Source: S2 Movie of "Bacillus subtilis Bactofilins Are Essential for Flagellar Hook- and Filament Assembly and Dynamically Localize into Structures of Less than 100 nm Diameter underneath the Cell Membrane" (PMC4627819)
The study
Bactofilins are a widely conserved bacterial protein family linked to cell shape and motility. The authors study the two B. subtilis bactofilins, BacE and BacF, using gene deletions, motility assays, staining of flagellar parts and fluorescence microscopy of tagged proteins in living cells.

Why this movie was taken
It is part of a set of fast time-lapse recordings made to compare how BacE, BacF and flagellar basal body proteins behave in live cells. The cells express BacF with YFP fused to its N-terminus; bright signal reports where YFP-BacF is. According to the matching figure, the strain is probably JEA104, in which the fusion is made from a xylose-inducible promoter at the original gene locus as the only BacF in the cell, filmed in late exponential growth. Single greyscale panel, one field of rod-shaped cells. The text gives 0.2 s intervals (stream acquisition, 515 nm laser); the file has 14 frames. No clock or scale bar is printed.

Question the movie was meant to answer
How is YFP-BacF distributed in the cells, and how does its signal behave over time?

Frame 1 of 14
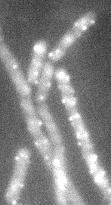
Bactofilins are small bacterial scaffold proteins. In other species they self-assemble without nucleotides into filaments or patches, often on the membrane, and there they help position enzymes or shape the cell. B. subtilis carries two, BacE and BacF, and the study asks how they relate to motility and the flagellar basal bodies, which are anchored in the cell envelope. Here YFP-BacF, probably the cell's only BacF, is made from a xylose promoter, so its level may differ from the natural one. Sub-second sampling tests whether its assemblies stay anchored or exchange and move, on a timescale far too short for growth or much new synthesis.

At the outset, YFP-BacF is split between a hazy pool filling the rods and several discrete foci per cell. Many small foci sit along the lateral edges and some near the poles, as expected for membrane-associated assemblies, although a projected image cannot prove attachment. Larger bright patches, such as those at one cell's end and along the long rod or chain, could be bigger assemblies or several unresolved foci. Cells differ in brightness, probably through uneven induction, protein content or focal depth. One frame cannot show whether any focus is mobile, nor whether foci coincide with basal bodies, which are unlabelled here.

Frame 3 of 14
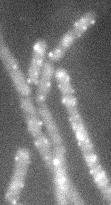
YFP-BacF is behaving as at least two populations, one held in place and one moving within fractions of a second. Many edge and polar foci keep their positions across 0.4 s, including those along the dimmer chain, at the tips of the upper rod and in the lower isolated cell, so these assemblies are probably tethered to the envelope or too large to diffuse far.

In the brightest long rod the pattern is less stable. An edge focus and its neighbouring patch in the upper half fade, a bright patch shows just beyond them at the intermediate time point, and by now the signal is concentrated further along. In the short cell, a focus appears near the lower pole and persists, and another emerges mid-cell. Such speed rules out growth or new synthesis and suits diffusing assemblies that move along the cell or in and out of focus; rapid exchange with the hazy pool is also possible. The modest overall dimming is probably photobleaching, not BacF loss.

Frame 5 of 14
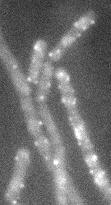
The mobile fraction of YFP-BacF keeps rearranging around assemblies that stay put, most clearly in the short cell. Its bright upper-pole patch splits within 0.2 s into a weaker edge focus and a separate, more medial signal, then is again concentrated at the edge 0.2 s later. This probably reflects mobile assemblies passing near a fixed edge focus or moving through the focal plane, rather than an assembly dissolving and rebuilding. The mid-cell focus noted earlier has gone from its place, so it was a brief visitor. The lower-pole focus dims and recovers without relocating, which could be small movements in depth or noise.

Elsewhere the anchored class holds: edge foci along the dimmer chain, the bright focus lower down where cells lie close together, and the foci in the isolated lower cell stay in place. In the long bright rod, the main patches remain in the same regions but change shape and intensity, suggesting locally confined movement or several unresolved assemblies.

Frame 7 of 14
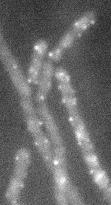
The mobile YFP-BacF assemblies are relocating or regrouping within one 0.2 s step, most clearly in the long bright rod. Its elongated mid-rod patch tightens into one compact focus, then loosens again as a sharp focus brightens about one and a half cell widths further up, at the cell edge. One assembly may have jumped there, which would suit fast diffusion, but the edge site already held faint signal, so local capture or a move into focus fits too. Nothing links the two foci for certain.

In the short cell, the medial signal again separates from the upper-pole edge focus and fades while that focus stays, supporting a fixed assembly with mobile neighbours. The lower half of this cell also becomes patchier.

The tip foci of the upper rod and the bright focus in the chain hold position, though a compact patch gathers just below the latter. The lower-pole focus of the isolated cell, steady for a second, loses about half its signal in one step without moving, so staying put for a second need not mean permanent anchoring. Release of BacF, defocus or bleaching could each explain it.

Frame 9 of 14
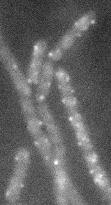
Mobile YFP-BacF is visiting a fixed site and leaving again, which separates the two populations more clearly than before. In the long bright rod, a bright patch appears on the inner side of the sharp edge focus for a single 0.2 s step while the mid-rod patch weakens. The patch then vanishes, leaving the edge focus in its original place and the mid-rod signal spread more evenly. So that focus is probably an anchored assembly that was there all along, which weakens my earlier suggestion that an assembly jumped to it. The visitor could have diffused up from mid-rod or come into focus from another depth. The short cell does the same at its upper pole: medial signal appears beside the edge focus, then is gone.

Below the steady bright focus in the chain, a compact patch loosens into haze, consistent with dispersal or defocus. In the isolated cell, the lower-pole focus has now gone completely, and a different focus strengthens on the other side of that pole, almost one cell width away. BacF may have been redistributed within the pole, or a second assembly may have grown or come into focus; the original site has not refilled.

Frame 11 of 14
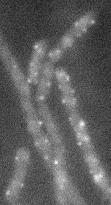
Mobile YFP-BacF assemblies gather and disperse again in several places, and some sites that keep their position lose signal. In the long bright rod, the sharp edge focus dims within 0.2 s as a broader patch appears across the cell's width. The edge site is then only faint, while a compact bright focus sits near the opposite side, slightly further along. A moving assembly smeared during the exposure and then pausing would look like this, though transfer from the edge focus is unproven. Farther down the same rod, a compact patch spreads into haze over two steps.

The upper rod's inner-tip focus also loses about 40% of its signal in one step, far more than the few percent by which whole cells dim, while a rounder patch forms mid-rod. Neither weakened focus has moved, so a small fixed core may carry a changing amount of BacF, although focus changes or abrupt bleaching of a few molecules could contribute. In the short cell, new signal stands out at the mid-cell edge.

The chain's bright focus and the outer-tip focus hold position. The isolated cell's newer polar focus strengthens further, and its original one stays absent.

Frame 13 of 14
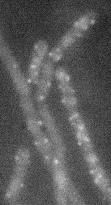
YFP-BacF is returning to a site it had nearly emptied, which supports a lasting edge site with changing BacF content. In the long bright rod, the compact focus weakens within 0.2 s into a looser patch while the faint edge site opposite brightens again. One step later that site is weaker and its signal stretches across the cell's width, as a mobile assembly passing by would look, although direct transfer is unproven. Farther down, a patch gathers and persists, while the large bright patch beyond it breaks into weaker spots.

The short cell's upper-pole focus, which I treated as fixed, fades over both steps as a mid-cell focus brightens; redistribution is possible, but so are separate bleaching and focus changes. The upper rod's mid-rod patch spreads out, and a second focus brightens beside its weak inner-tip focus.

The chain's foci and the outer-tip focus stay in place. The chain's bright focus nevertheless drops by about a quarter in one step, while cells as a whole dim by only a few percent. Even this steadiest site may therefore lose BacF, shift slightly in depth, or carry few enough fluorophores for bleaching to look stepwise.

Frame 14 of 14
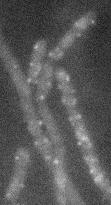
YFP-BacF is again bright at the short cell's upper-pole edge, the same place where it had faded, while the mid-cell focus weakens to a small edge spot. That recovery makes permanent bleaching an unlikely cause of the earlier fading, so my first reading of a lasting site was probably right. BacF refilling the site, a small move in depth or YFP blinking could each explain it, and transfer from mid-cell is unproven.

In the long bright rod, the signal that stretched across the cell draws in toward one side. Farther down, one patch disperses while the weaker spots beyond it regroup into a compact bright focus, consistent with mobile assemblies.

The chain's foci and the outer-tip focus hold position to the end. Across about 2.6 s, then, BacF occupies lasting edge and polar sites, a haze and rapidly shifting patches. Whether those sites are basal bodies cannot be told without a second label.

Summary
B. subtilis holds YFP-BacF in three forms: a haze filling the rod, small foci at the cell edges and poles, and larger mobile patches. In other bacteria, bactofilins self-assemble and often attach to the membrane (PMC12448750); the lasting edge foci fit this, but attachment was not tested.

Most foci stay put. About three quarters are found again at the same place 0.2 s later and over half after 2.6 s. Foci along the dim chain and at the upper rod's outer tip are the steadiest, so they are probably anchored. Patches gathered, spread and shifted within 0.2 s, most clearly in the long bright rod and the short cell, too fast for growth or new synthesis. One edge site in the long rod was faint from 0.4 to 1.0 s, bright at 1.2 and 1.6 s, faint at 2.0 s and brighter at 2.2 s, so a site can persist while its signal varies. Other foci are lost: one at the isolated cell's lower pole halved at 1.2 s and was gone by 1.4 s, as another strengthened elsewhere at that pole. Whole-cell signal fell by over 40%, probably mainly through photobleaching.

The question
The movie answers this partly. YFP-BacF forms several foci per cell, mainly at edges and poles, over a haze with larger patches (frame 1). It shows at least two behaviours. Chain foci and the outer-tip focus remain in place (frames 1, 5, 9, 11 and 14), whereas patches in the long rod and short cell rearrange (frames 4 to 9, 11 and 14). In the study's companion recordings, flagellar FliG foci persist from frame to frame about as well as the BacF chain foci, while BacE foci persist much less, although densities and perhaps frame intervals differ. A later paper from the same field describes BacF assemblies as relatively static and partly colocalizing with basal bodies (PMC9103452). Fluctuating edge signal shows that the classes are not cleanly separated.

It cannot establish whether individual assemblies travel between sites, exchange subunits or move through focus. Sampling at 0.2 s leaves trajectories ambiguous, 2.6 s cannot prove permanent anchoring, and basal bodies are unlabelled.

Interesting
1. Some edge sites lose and regain signal without moving, notably in the long rod (frames 6, 7, 9, 11 and 12) and at the short cell's upper pole (frames 11, 13 and 14). A fixed platform may capture and release BacF. Recurrence is moderately certain; the mechanism is not, since focus changes or blinking could mimic it. Single-molecule tracking in TIRF, or photobleaching single foci, would test it.

2. Cells differ in how much BacF moves. The long rod and short cell, the two brightest, fluctuate most, roughly twice as much per step as the chain. Perhaps BacF beyond what fixed sites can hold forms mobile assemblies. Confidence is low: the upper rod fluctuates more than the isolated cell at similar brightness, so expression level alone does not explain it. Titrating xylose and comparing with native expression would test it.

3. Patches often occupy separate zones, such as both ends and the middle of the upper rod (frames 1 and 11). Large assemblies may be excluded by nucleoids or confined by septa. This is a guess. DNA and membrane stains, then observation after nucleoid compaction, would test it.

